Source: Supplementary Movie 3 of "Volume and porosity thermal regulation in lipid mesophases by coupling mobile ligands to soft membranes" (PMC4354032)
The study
The authors coat giant unilamellar vesicles (cell-free, cell-sized lipid bubbles made of DOPC) with short DNA tethers. Each tether is a double-stranded spacer with a cholesterol anchor, free to diffuse in the membrane, and a single-stranded sticky end. They study how DNA and membrane mechanics together set the response of vesicle pairs and networks to temperature.

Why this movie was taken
It is a specificity control. The usual samples carry two complementary sticky ends, a and a′; here the DNA is non-complementary (according to the methods, all tethers carry a′). Top: greyscale epifluorescence of the vesicles; the signal is SYTO9, a dye that fluoresces when bound to double-stranded DNA, so it marks the DNA tethers on the membranes. Bottom: sample temperature against time, with a square marking the current frame; it runs from about 29 °C to 0 °C and back to about 30 °C. 60 frames; the plotted axis spans about 3 min (the methods give a slower ramp, about 2 °C per min, for the main measurements, so real timing is somewhat unsure). Scale bar 15 µm.

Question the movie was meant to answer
How do vesicles carrying only non-complementary DNA behave towards one another as temperature changes?

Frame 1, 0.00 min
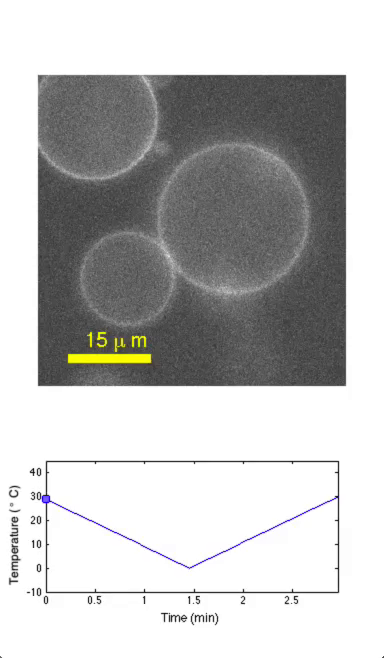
These vesicles are cell-free spheres of fluid DOPC bilayer, and each carries DNA tethers that drift laterally on their cholesterol anchors. SYTO9 bound to the double-stranded spacers outlines each membrane. With complementary ends, a and a′ can pair across a gap as bridges or on one vesicle as loops. Bridged tethers are known to gather at the contact between fluid bilayers, which spreads into a flat patch (PMC12080341), while membrane tension resists its growth. Here every tether carries a′, so neither bridges nor loops should form. Temperature pulls two ways: cooling favours base pairing, but it also shrinks bilayer area and so takes away the slack a patch needs. In the study's complementary pair the second effect wins for patch size: the patch is about 12 µm long near 30 °C and shrinks to about 5 µm near 0 °C, always several times brighter than the rims. The warm ends are therefore where a patch should be largest, and tether gathering should show at any temperature.

At about 29 °C these vesicles look unbound. The two complete ones, roughly 17 and 27 µm across, touch or nearly touch, yet both stay essentially circular, with no flat patch. A third, partly out of view, sits about 7 µm from the large one. The brighter line where the pair meets is less than twice as bright as a rim, about what two DNA-coated membranes overlapping within the optical blur would give, rather than tethers gathering there. Proximity alone does not show adhesion.

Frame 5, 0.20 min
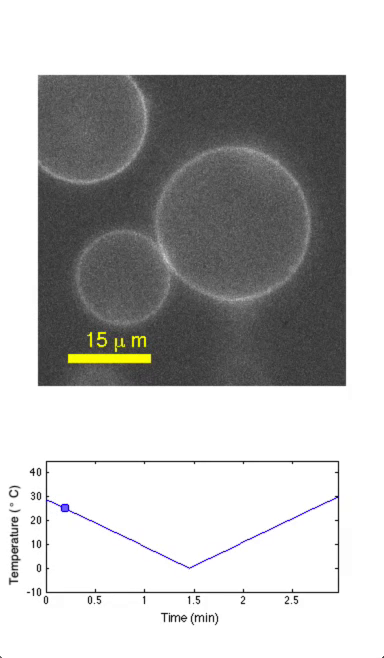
The pair shows no adhesive response as the sample cools from about 29 to 25 °C, as expected if a′ tethers cannot bridge to one another. The two vesicles stay in close proximity with centre-to-centre distance unchanged within about 0.1 µm, and neither forms a flat patch. The bright junction persists at less than twice the rim brightness, so it gives no good evidence that tethers are being recruited there. Staying together does not by itself show binding: probably both lie near the chamber floor, where large vesicles diffuse slowly, although weak nonspecific attraction remains possible.

The large vesicle itself changes. From 0.15 min its outline, until then very round, becomes slightly uneven and its diameter grows by 2–3%, while its two neighbours stay taut and round. A vesicle that gains a little slack can undulate and sag wider at its equator, so this is probably spare membrane area appearing. Cooling alone should remove slack, so the source is unclear; a reabsorbed bud or tube, or a change of height, could contribute.

The third vesicle shifts by roughly 2 µm, most of it in the first step, and its gap to the large vesicle widens by about 1.5 µm. It is therefore free to move and is not being drawn into a cluster; Brownian motion or gentle convection from the temperature ramp could move it.

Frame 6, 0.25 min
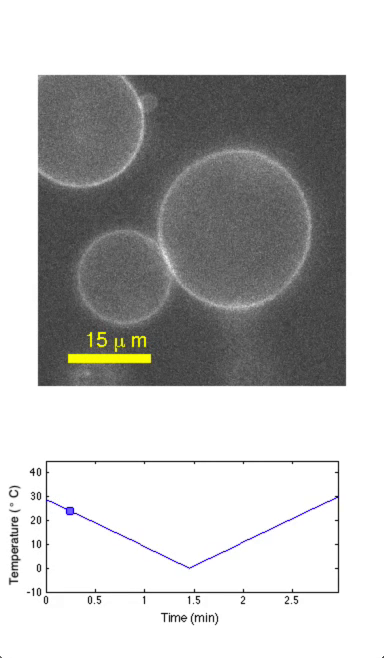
The pair still shows no clear adhesive response at about 24 °C, although the vesicles are moving. The large vesicle shifts by roughly 1 µm, mainly along the side of its smaller neighbour, which barely moves, so the axis joining their centres turns by a few degrees. This sliding suggests that the contact is not pinned, though it does not exclude binding, because tethers in a fluid bilayer can drift with the contact. The centres come about 0.4 µm closer and the junction looks slightly brighter, as greater overlap of the two rims would make it; without a growing flat patch there is no need to invoke recruited tethers.

The large vesicle also becomes about 4% longer than wide, its strongest distortion so far, continuing the unevenness that began at 0.15 min. Its smaller neighbour stays round, so this is probably a shape undulation of a membrane with spare area. The third vesicle moves about 1 µm and its gap to the large one widens by about 0.6 µm. A faint vesicle roughly 3 µm wide lies against the third vesicle's edge; a similar one was beside it at the start, so this may be one small companion going in and out of focus, but whether it is attached cannot be judged.

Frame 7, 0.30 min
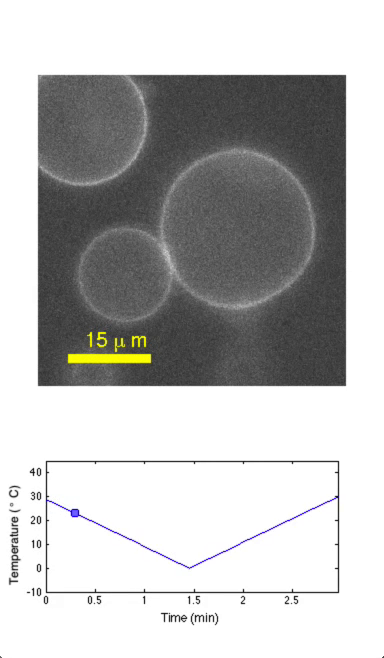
The pair still shows no adhesive response at about 23 °C. Its contact neither lengthens nor flattens the vesicles, consistent with a′ tethers forming no bridges. The two rims merge into one line at the junction, but once their blur is allowed for, the fitted outlines overlap by only about 0.2 µm. That is less than the roughly 0.7 µm expected if two such spheres touched while resting on one floor, where their equators lie at different heights. The pair is thus touching at most lightly, or lies closer to one height. Nothing here needs an adhesion patch, although a weak attraction is not excluded.

All three large vesicles move by roughly half a micrometre in partly shared directions, suggesting slow flow or stage drift plus independent diffusion. The pair's centres separate by only about 0.1 µm, within measurement error, so this is not detachment. The tiny vesicle beside the third fades to a faint blur, probably leaving focus. The large vesicle is still uneven, about 2% longer than wide, making a momentary motion blur less likely than a slightly slack membrane; cooling has not yet visibly tightened it.

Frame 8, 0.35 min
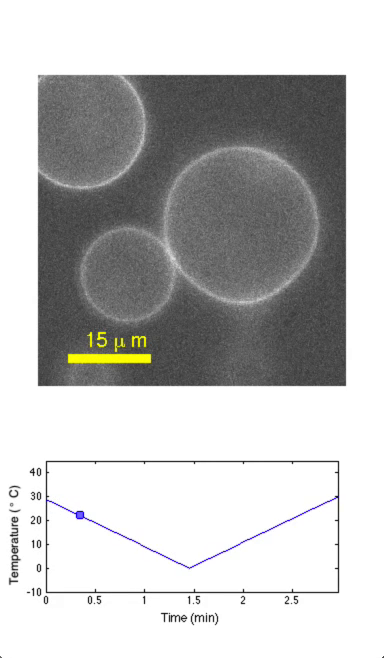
The pair still forms no adhesion patch at about 22 °C, and its contact loosens slightly. The large vesicle moves roughly 1 µm, partly along and partly away from its smaller neighbour, which follows by about half as much. Their centres separate by about 0.4 µm, the outlines overlap less, and the bright junction looks a little shorter and dimmer against the rims. Brightness that falls as the membranes part fits overlapping rims rather than gathered tethers, as expected when a′ ends cannot pair. The loosening alone is not diagnostic, because a bridged patch also shrinks as cooling tightens the membranes; the better evidence is that no bright, flat patch was there to shrink. One small step does not establish detachment, and the partial following could be hydrodynamic coupling or weak attraction.

The third vesicle moves about 0.7 µm in a roughly opposite direction to the large one, so stage drift alone cannot explain the motion; independent diffusion or uneven flow probably contributes. The large vesicle is still not circular: the elongation has given way to a more irregular, faintly angular outline, while both neighbours remain round. Its membrane therefore probably still has spare area and keeps undulating.

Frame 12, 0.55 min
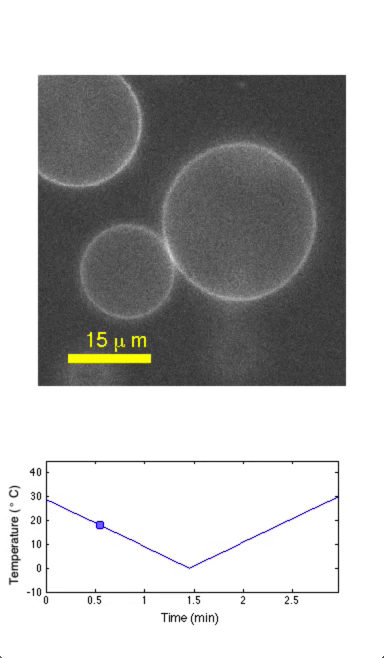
At about 18 °C the pair still forms no adhesion patch, as expected when cooling stabilises base pairing but a′ tethers have no complementary partner. The slight loosening at 0.35 min lasted until about 0.45 min and then reversed: the centres came about 0.4 µm closer by 0.50 min and stayed there. The junction dimmed while the vesicles were apart and brightened again as they closed, which is how two overlapping rims should behave. Both vesicles keep their curvature beside it with no flat facet, so superimposed membranes explain the brightness better than recruited tethers, though weak nonspecific attraction is not excluded.

All three vesicles move partly in the same direction, suggesting slow drift of the fluid or stage. Beyond that, the third moves farther from the large one by a few tenths of a micrometre, so no long-range attraction is gathering them. The large vesicle keeps changing shape, nearly round at 0.50 min but over 2% longer than wide again now, so it still has slack membrane. Neither complete vesicle shrinks measurably: a 4 °C drop should remove only about 1% of bilayer area, and a slack vesicle can give that up without becoming narrower.

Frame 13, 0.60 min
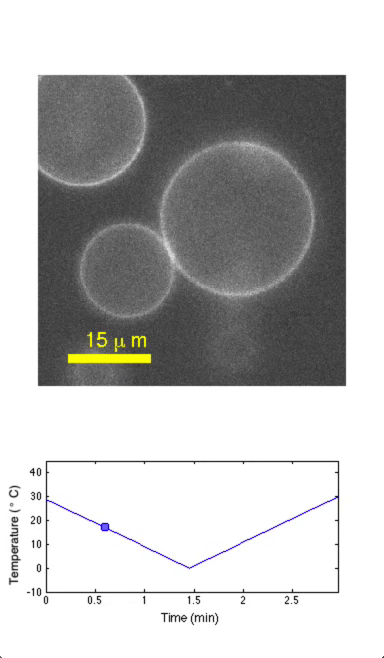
At about 17 °C the large vesicle seems to have been pulled taut, while the pair still forms no adhesion patch. Its outline, uneven since 0.15 min, is now circular to within about half a per cent, and its diameter falls by about 1%. Thermal contraction of the bilayer, as spare area runs out, would do this, though one frame cannot distinguish it from a passing round shape. The large vesicle shifts by about 0.6 µm, partly along the side of its smaller neighbour, which stays nearly still. Their centres come perhaps 0.1–0.2 µm closer, within measurement error. Both membranes keep their curvature beside the junction, which is no brighter than two superimposed rims, so there is no sign of gathered tethers.

The third vesicle moves about 0.8 µm toward the large one, narrowing their gap by roughly 1 µm and reversing the earlier separation. It is still more than 8 µm away, far beyond the nanometre reach of the DNA, so this is probably diffusion or uneven flow rather than attraction. A blurred vesicle beneath the large one's lower rim becomes more distinct, probably nearing focus; whether it touches the large vesicle cannot be judged.

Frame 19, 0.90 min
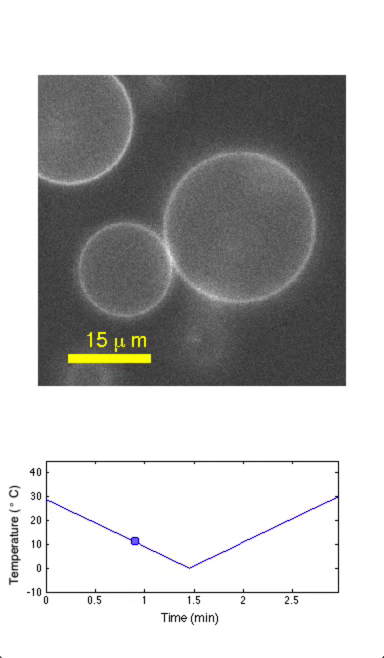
At about 11 °C the large vesicle is still free to slide around its smaller neighbour. It moves roughly 1.6 µm along the smaller one's side, turning the line through their centres by about 5°. The centre distance ends within about 0.1 µm of where it began, after a brief opening of about 0.4 µm at 0.65 min during which the junction dimmed. Both membranes stay rounded beside the junction, which stays below twice the rim brightness. A further 6 °C of cooling has therefore produced neither a patch nor tether gathering, as expected if a′ tethers cannot bridge. The lasting proximity could still reflect weak nonspecific attraction or just slow diffusion on the chamber floor.

The large vesicle has stayed round throughout and has narrowed by a further 1–1.5%. The earlier undulations have not returned, so cooling has most likely used up its slack and left the membrane taut. A taut sphere can narrow further only by losing some water, so a little leakage through a strained membrane is possible; its neighbour shows no measurable shrinkage.

The third vesicle reverses its approach and moves more than 2 µm away, widening its gap to the large one to about 12 µm, so the earlier narrowing was probably drift or diffusion. The blurred vesicle below shifts several micrometres sideways relative to the large one, making firm attachment unlikely.

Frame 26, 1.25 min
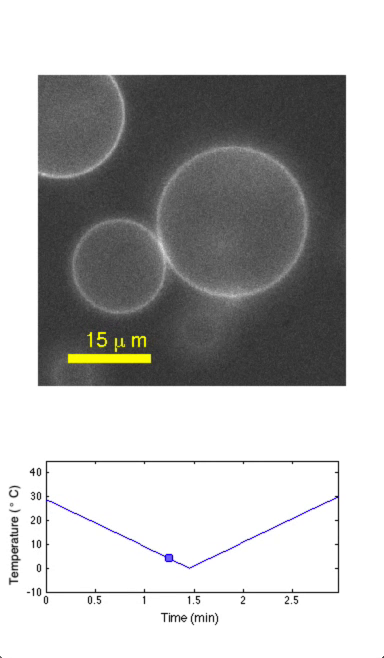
At about 4 °C the pair is still unadhered as far as its shape shows. Even this near the cold end, where complementary sticky ends should pair strongly, the a′ tethers produce no flat facet. The contact also loosened for a moment: at 1.00 min the centres were about 0.5 µm farther apart and the junction dimmed, then both recovered by 1.10 min. The line joining the centres rocks by only a degree or two. The junction ends no brighter relative to the rims than before, which weakens any case for tethers gathering there, and its dimming when the membranes part again points to simple overlap.

The pair travels together by roughly 1.3–1.7 µm, but the separate third vesicle moves about 2 µm the same way. Shared fluid or stage drift therefore explains most of the travel, without binding, and the third vesicle's gap stays near 12 µm.

The large vesicle stays as round as its neighbours, with no undulations, as a membrane tightened by cooling should. Such tightening keeps even a bridged patch small: in the study's complementary pair it shrinks on cooling, though it stays several times brighter than the rims. That bright line is missing here. Rewarming, which should restore slack area, is a useful second check for weak attraction.

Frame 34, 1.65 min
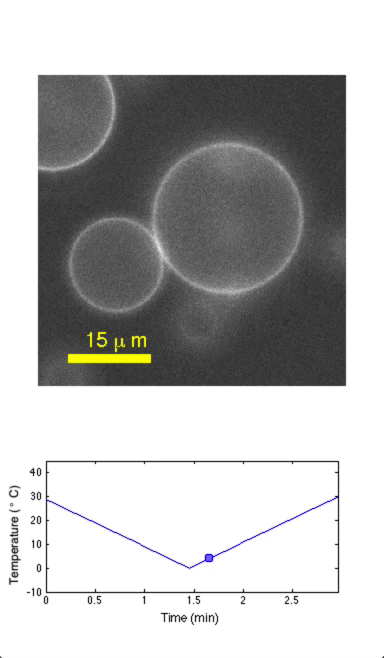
The pair passes through the coldest point, about 0 °C, and rewarms to about 4 °C without forming an adhesion patch, so even the strongest pairing conditions of the ramp give the a′ tethers nothing to bridge. In the study's complementary pair, the patch is at its smallest near 0 °C but still about 5 µm long and roughly seven times brighter than the rims; here the junction stays below twice the rim brightness. Because the temperature now matches that at 1.25 min, the two states can be compared directly: centre spacing agrees within about 0.1 µm, the joining line turns by only about a degree, and both membranes stay round beside the contact. The junction brightness only flickers, so no lasting recruitment of tethers is evident. Frozen membranes are unlikely to explain this, since DOPC is known to stay fluid well below 0 °C.

The third vesicle drifts about 2 µm away, while the large one moves roughly 1 µm and its neighbour slightly less in similar directions. Shared flow or stage drift plus independent motion fits this, and the third vesicle's gap widens by about 1 µm. Only 4 °C of rewarming restores too little slack area to test weak attraction yet: the large vesicle is still smooth and round.

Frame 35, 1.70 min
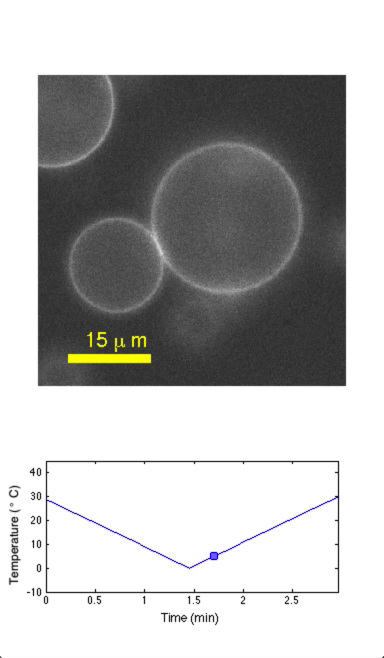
At about 5 °C, one degree further into rewarming, the pair still behaves as two unbridged vesicles. The large vesicle shifts by only about 0.2 µm toward its smaller neighbour, which stays put. Their outlines overlap slightly more and the bright junction looks marginally longer, but neither membrane flattens beside it. A shift this small lies within the jitter seen before, and two superimposed SYTO9-labelled membranes would brighten the line without any tethers gathering. One degree should also restore only a few tenths of a per cent of slack area if thermal expansion alone acts, and the large vesicle remains smooth and round, so this is not yet a test of weak attraction.

The third vesicle moves about 0.5 µm, again slightly away from the large one, consistent with diffusion or slow flow rather than attraction. The blurred vesicle below loses its faint ring, probably by leaving focus; it may lie at a different height from the pair, so its closeness in the image does not show contact.

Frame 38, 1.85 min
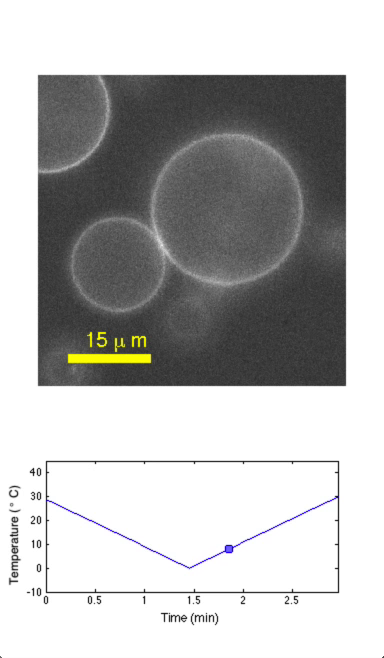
At about 8 °C, the large vesicle still slides freely around its smaller neighbour, so the contact is not pinned. It moves roughly 1.6 µm, mostly after 1.75 min, while the small one shifts only 0.3–0.4 µm, and the line through their centres turns by about 4°. The centres end perhaps 0.4 µm farther apart, and the junction looks slightly shorter and no brighter. Both membranes remain round, as expected if a′ tethers form no bridges. This marginal loosening is no larger than earlier jitter and does not establish detachment. Sliding in continued proximity also leaves room for weak attraction, because fluid membranes can roll or shear past each other.

The third vesicle moves about 1.3 µm, largely opposite to the large one, so stage drift alone cannot explain the motion; diffusion or uneven flow probably contributes. Its gap to the large one narrows by about half a micrometre but remains near 13 µm. The blurred vesicle below regains a faint ring and does not follow the large one, further evidence against firm attachment.

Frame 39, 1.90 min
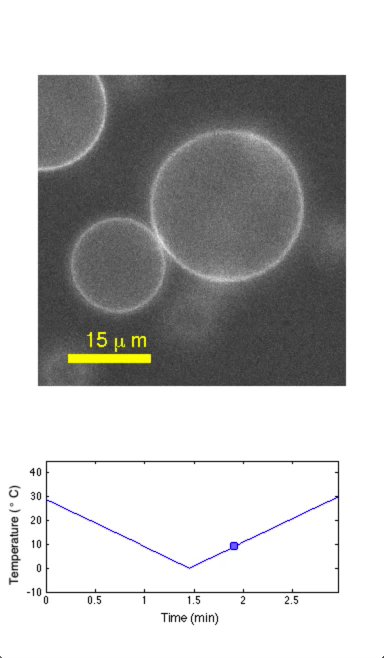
At about 9 °C the pair seems to be loosening slightly rather than adhering, as expected if the a′ tethers form no bridges. The large vesicle moves about 0.6 µm, partly along and partly away from its smaller neighbour, which barely shifts. Their centres separate by a further 0.3–0.4 µm, so the outlines now just touch or nearly so, and the junction is dimmer and more diffuse. This supports superimposed SYTO9-labelled membranes, rather than gathered tethers, as the source of its brightness. Together with the previous step, the spacing has grown by roughly 0.7 µm, comparable to the brief openings seen in the cold, so detachment is not established.

The large vesicle is also becoming slightly uneven again, a little over 1% longer than wide, after staying smooth since 0.60 min, while its neighbours stay round. This may be the first slack returned by thermal expansion of its bilayer. Nothing is drawn out toward the neighbour, so it does not look like a bridge pulling on the membrane.

The third vesicle moves about 0.7 µm, partly in the large one's direction and partly away from it. That suggests slow flow plus independent diffusion, with the smaller vesicle perhaps held back by its surface or lying in slower fluid.

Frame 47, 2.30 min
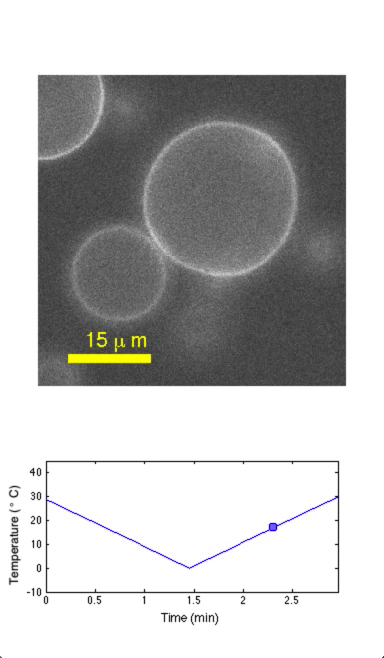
At about 17 °C the pair behaves as two unbound vesicles. The loosening at 1.90 min was not a steady separation: the pair closed up again, with a bright junction until about 2.15 min, then opened by nearly 1 µm at 2.25 min. The outlines now barely touch, and the contact is only slightly brighter than the large vesicle's rim. At the same temperature on cooling they overlapped, so proximity has not matured into adhesion.

The small vesicle's rim has also dimmed and blurred since about 2.20 min while the large one stays sharp, so the small one has probably shifted in height. That defocus would weaken the superimposed junction, so detachment remains unproven. The two also slide in roughly opposite directions, by about 1.6 µm each, turning their axis by about 8°.

The large vesicle's outline has undulated through most of this interval, up to about 2.5% longer than wide and with changing orientation. Rewarming should restore a few per cent of membrane area, and this shows directly that the large membrane has slack to spare, as it did at similar temperatures on cooling. Yet no flat patch spreads, although slack is what lets a bridged contact grow: in the study's complementary pair the patch lengthens on warming. This second check argues against appreciable nonspecific attraction, as expected for a′ tethers alone.

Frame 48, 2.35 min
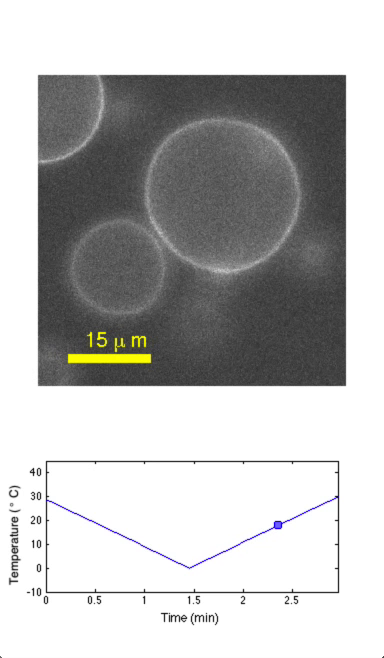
At about 18 °C the pair still behaves as two unbound vesicles, as expected when no a′ tether can bridge. The outlines barely touch or leave a gap too narrow to resolve, and the distance between centres is unchanged. The large vesicle is still almost 3% longer than wide, but neither membrane flattens against or is drawn out toward the other, as a bridged contact under strain might be.

Both move roughly 1 µm in broadly the same direction while the third vesicle shifts about 0.6 µm the opposite way, so stage drift alone cannot explain the shared travel. Uneven flow or hydrodynamic coupling between close neighbours probably does, although weak attraction cannot be excluded from one step.

The large vesicle's SYTO9 rim is softer, probably from a height or focus change, yet it is brightest at its lower edge, where the blurred vesicle's glow overlaps it. This supports superposition as a source of bright rims, though contact with that vesicle cannot be judged.

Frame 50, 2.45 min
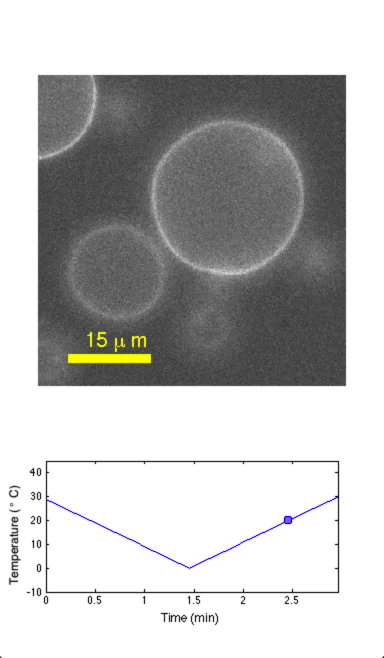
The pair now separates, which is the clearest evidence yet that the a′ tethers do not hold the two vesicles together. As the sample warms from about 18 to 20 °C, their centres move roughly 1 µm farther apart over two successive steps, opening a dark gap of more than 1 µm. The tethers reach only nanometres, so they can no longer span it. The smaller vesicle's blurred rim makes the exact width uncertain, but a difference in height can only shorten the centre distance seen in the image, so defocus cannot create this separation.

The large vesicle is still undulating by about 2%, but neither outline is drawn out toward the other and no visible membrane strand connects them. The bright junction vanishes with the overlap, as expected for superimposed SYTO9-labelled membranes. Because no adhesion patch formed in the cold, and a complementary pair in this study holds a large patch at this temperature, this is probably drift apart rather than melting of bridges, although very weak earlier attraction remains possible.

The third vesicle moves about 1.5 µm and its gap to the large one widens by nearly 3 µm, so uneven flow or independent diffusion probably contributes.

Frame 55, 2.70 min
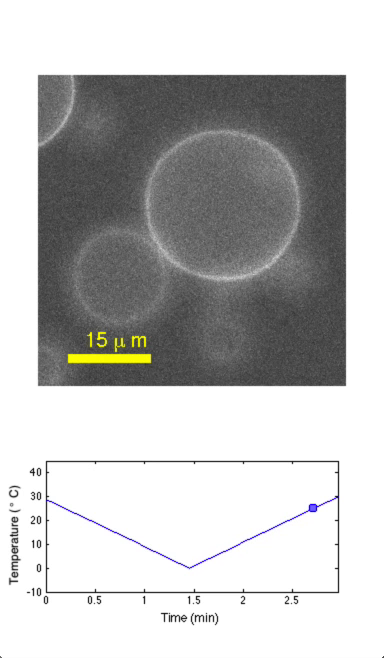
The vesicles come back together at about 25 °C without sticking, so the separation at 2.45 min was one excursion in a free, reversible motion. The gap holds until about 2.55 min, then mostly closes in uneven steps. The pair's centres end roughly 1.5 µm closer than at their widest and the outlines about touch. The junction brightens slightly again as the membranes meet in projection, but neither vesicle forms a flat facet. The smaller one's fainter, blurrier SYTO9 rim suggests it has changed height, so true contact is unproven.

The large vesicle moves about 1.6 µm and the smaller one about 1 µm, partly toward its neighbour. The third vesicle moves about 4 µm away. Uneven flow plus diffusion fits better than attraction, though a weak attraction could go unnoticed.

The large vesicle is now about 3% wider than tall, one of a run of changing distortions since about 1.95 min. These probably reflect membrane slack regained on warming, and that slack has not gone into adhesion.

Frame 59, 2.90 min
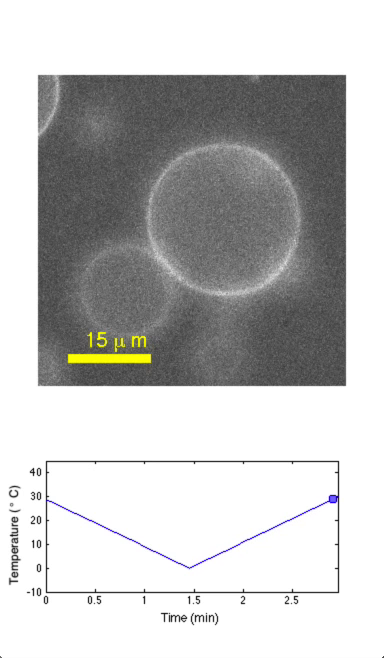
The system nears the end of its thermal cycle at about 29 °C much as it began: two vesicles in close proximity with no clear adhesion patch, as expected when a′ tethers have no complementary partner. The pair's centres come roughly 1 µm closer, back to their starting separation, and their blurred outlines again overlap. The junction brightens and lengthens with this overlap, but it stays only modestly brighter than the large vesicle's rim, whereas a bridged contact in this study outshines its rims more than fourfold at this temperature. It looks a little straighter at the end, but the smaller vesicle's blurred rim hides its shape, and superimposed SYTO9-labelled membranes remain the simpler explanation.

Both vesicles travel almost 3 µm in similar directions, while the third recedes by about 3 µm on a different course. Stage drift alone cannot explain this. Uneven flow and hydrodynamic coupling probably do, though weak attraction is not excluded.

The large vesicle keeps fluctuating, nearly circular at 2.80 min but about 2% out of round again at 2.85 and 2.90 min, so it still has slack membrane that is not being spent on a patch. Over the cycle, contact stayed reversible, with no sign of lasting temperature-driven adhesion, although this is only one pair.

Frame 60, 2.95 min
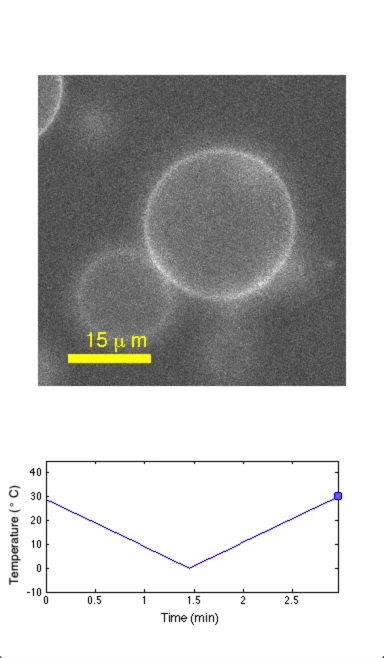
At about 30 °C, the end of the ramp, the pair is close together but still forms no clear adhesion patch, as expected when a′ tethers cannot bridge. This is where a bridged contact should be near its largest: in the study's complementary pair the patch at this temperature is about 12 µm long, flat and more than four times brighter than the rims. Here the centre distance is unchanged within measurement error, and the junction follows the large vesicle's curve, so the slight straightening at 2.90 min has not developed into a facet. The large vesicle's opposite lower rim, beside out-of-focus glow, is about as bright, so the SYTO9 signal gives no evidence of tethers gathering specifically at the contact.

Both vesicles move roughly 1 µm in similar directions, while the third shifts about 0.7 µm differently. Uneven flow plus diffusion probably explains this. The large vesicle looks almost 2% narrower than one frame earlier despite warming, and its rim is more blurred, so a shape fluctuation or focus is the likely cause.

Across the cycle, sliding, separation and re-approach without patch growth argue against appreciable nonspecific adhesion. One pair cannot exclude very weak attraction.

